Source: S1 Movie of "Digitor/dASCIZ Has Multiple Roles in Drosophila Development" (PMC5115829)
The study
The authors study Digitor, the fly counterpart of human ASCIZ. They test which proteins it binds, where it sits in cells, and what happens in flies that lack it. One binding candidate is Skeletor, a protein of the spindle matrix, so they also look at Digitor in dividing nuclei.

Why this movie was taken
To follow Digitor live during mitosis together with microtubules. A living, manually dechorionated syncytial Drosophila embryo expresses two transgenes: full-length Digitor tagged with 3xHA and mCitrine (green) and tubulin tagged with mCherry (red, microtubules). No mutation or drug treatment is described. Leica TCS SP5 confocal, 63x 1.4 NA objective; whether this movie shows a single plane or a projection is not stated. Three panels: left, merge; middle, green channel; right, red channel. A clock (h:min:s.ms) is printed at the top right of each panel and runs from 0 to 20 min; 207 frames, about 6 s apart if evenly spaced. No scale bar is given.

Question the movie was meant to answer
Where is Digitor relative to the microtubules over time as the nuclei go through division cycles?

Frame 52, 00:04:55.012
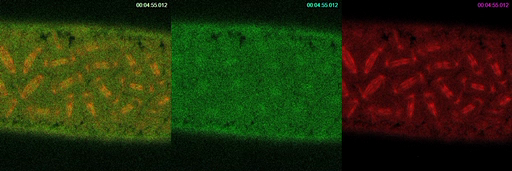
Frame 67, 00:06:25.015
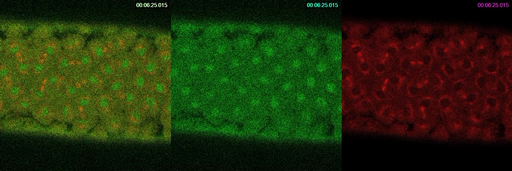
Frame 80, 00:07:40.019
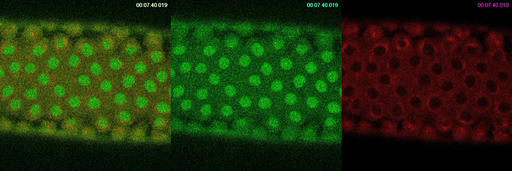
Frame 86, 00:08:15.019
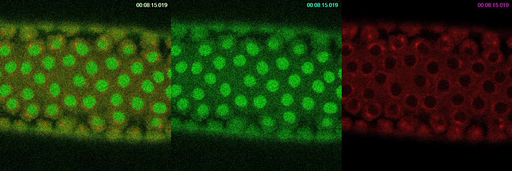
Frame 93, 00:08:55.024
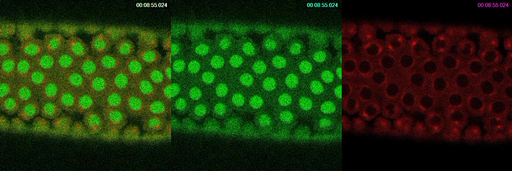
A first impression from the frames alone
The nuclear array moves back and forth after each division: toward the leading end, then back. Seen: midzone bundles followed from about 5:00 to 6:10 all shift together, by more than one daughter-nucleus diameter, toward the end that led mitosis. The same daughters then move the opposite way from about 6:25, slowing by about 9:00. The second round repeats this: bundles shift toward the leading end from 17:10 to about 18:50, and the array has reversed by 19:15-20:00. The notes record only the last drift. While the leaders elongate there may be a smaller shift the other way (about 16:30-17:05). Established: back-and-forth nuclear movements after syncytial fly divisions have been described elsewhere. Inference: leaders that elongate first would push the array away from their end, laggards elongating later would push it back toward that end, and cortical actomyosin or elastic recoil would return it. Shift direction and phase would then be set by the mitotic wave.

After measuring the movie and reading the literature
Fly embryo nuclei swing back after each division
In this one fly embryo the sheet of surface nuclei slides about one to three nuclear widths along the body axis as each of two divisions ends and then slides back, a kind of swing that earlier papers have already described.

What could not be tested comes first: the cause. There is one embryo, no actin label and no perturbation, and the frame does not contain the start or end of the mitotic wave.

A syncytial fly embryo has no cell walls between its nuclei, so forces from one dividing nucleus can move its neighbours. The first reader saw the nuclear sheet slide one way after anaphase and then back. That is correct. In the first mitosis 38 of 38 tracked tubulin features moved toward the end that divided first, by a median of 16 px; in the second, 45 of 45, by 19.5 px. Then 25 of 25 and 55 of 55 followed nuclei moved back, while in a quiet interphase window the same method gave 11 left, 9 right and 3 still. Nuclei are 9-13 px wide. The second return is cut off. A smaller left-right swing also follows envelope breakdown in both mitoses.

The suspected small shift away from the leading end is weaker. Single features support it in the second mitosis (37 of 41) but not the first (15 of 27), and lateral motion is as large at that time.

Stage drift is unlikely but not excluded by a fixed landmark. A simulated rigid shift moves the sloping outline by about 1-1.4 px on average, and the real outline moved under 0.2 px; yet the top edge alone is not decisive in the first mitosis, and speed is nearly flat across the width. The sheet stretches while moving and compresses early in the return, which a rigid drift cannot do.

The proposed cause is partly supported. Elongation ends 20-25 s earlier at the right, and the main shift starts as it ends in the field. Late spindles beyond the left edge may push, but are not visible. The right side moved farther than the left, against a push from the left alone. The first return also exceeded the main shift that preceded it.

The source paper reports none of this in the parts read; its text and Fig 6 concern Digitor at the spindle. Idema et al. describe axial collective displacement after metaphase and anaphase. Lv et al. 2020, not opened, named the yo-yo movement; a later paper summarises it as spindle-driven with an F-actin-dependent return. The motion is real and already known. Only the sign of the strain might be new, and that rests on two divisions of one embryo.

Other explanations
1. Stage or whole-embryo drift (4%). Test: shift a real frame rigidly and remeasure the sloping outline. Mean edge change predicted about -1.0 px (M1) and -1.4 px (M2); observed about -0.1 and -0.16 px. Return M1: predicted top/bottom +0.75/+1.2, observed +1.1/-1.3. Against me: the top edge alone is not decisive in M1 (-0.47 seen, -0.85 predicted) nor in the M1 return; the verdict rests on the bottom edge in M1 and both edges in M2. It is a roughly 1 px test, the width changes at the same time, and velocity is nearly flat across the width with peripheral cytoplasm included, as drift would also give. Axial strain, phase repetition and the quiet control tell against it. No independent static landmark exists.

2. Focus or depth change (3%). Visible width changes and jumps occur near 8:00 and 10:00, but features slide continuously in both channels and individual nuclei can be followed.

3. Registration slipping to neighbouring nuclei (under 2%). Patch registration, feature tracking with a backward check and centroid linking agree on the main shift and return.

4. Relaxation or pull on the leading side, or cortical flow, instead of or beside laggard push (about 35% as contributor). For: right side moves farther and faster. Against: still-separating daughters inside the field could give the same stretch; one embryo, truncated field.

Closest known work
Nearest opened: PMC3813724 (Idema et al. 2013). After both metaphase and anaphase the nuclei move collectively, almost only along the long axis, a "breathing mode" following the wavefront, relaxing over about half the mitotic phase or half the next interphase. Same: two rounds per cycle, axial, wave-linked, slow relaxation. Differs: histone label, whole embryo, "new equilibrium positions"; its displacement figure could not be viewed, so direction relative to the wave was not compared.

Not opened: Lv et al. 2020 Curr Biol, "The emergent Yo-yo movement of nuclei driven by cytoskeletal remodeling in pseudo-synchronous mitotic cycles". Known from its title and one sentence in PMC9259616 (opened): spindles of a division wave drive anisotropic nuclear movement, and nuclei return to their original positions in an F-actin-dependent manner. Same motion, and close to the reader's mechanism.

PMC13197460 (opened in part): drift of nuclear groups over cycles; slower. PMC10911390 (opened in part): aster repulsion, no such swing in passages read. PMC10645513 (search result only): cortex-driven axial flows.

Left as possibly new: only the sign of the axial strain, which the unopened Lv paper may cover.

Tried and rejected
Stage drift: simulated rigid shift of the outline, rejected with the limits under rivals. Red outline: unstable, unused. Speed across the width: nearly flat, about 21-24 px/min (M1) and 18-24 px/min (M2), does not separate flow from drift. Envelope breakdown as a fine wave clock: right-left difference only about 5 s, too coarse. First velocity search range could clip the fastest steps, so checks are not used for peak strain; a check replaces them. Template tracking of the M1 return: 0 of 30 passed; replaced by centroid linking. Pre-shift as a regular event: not upheld by single features in M1.

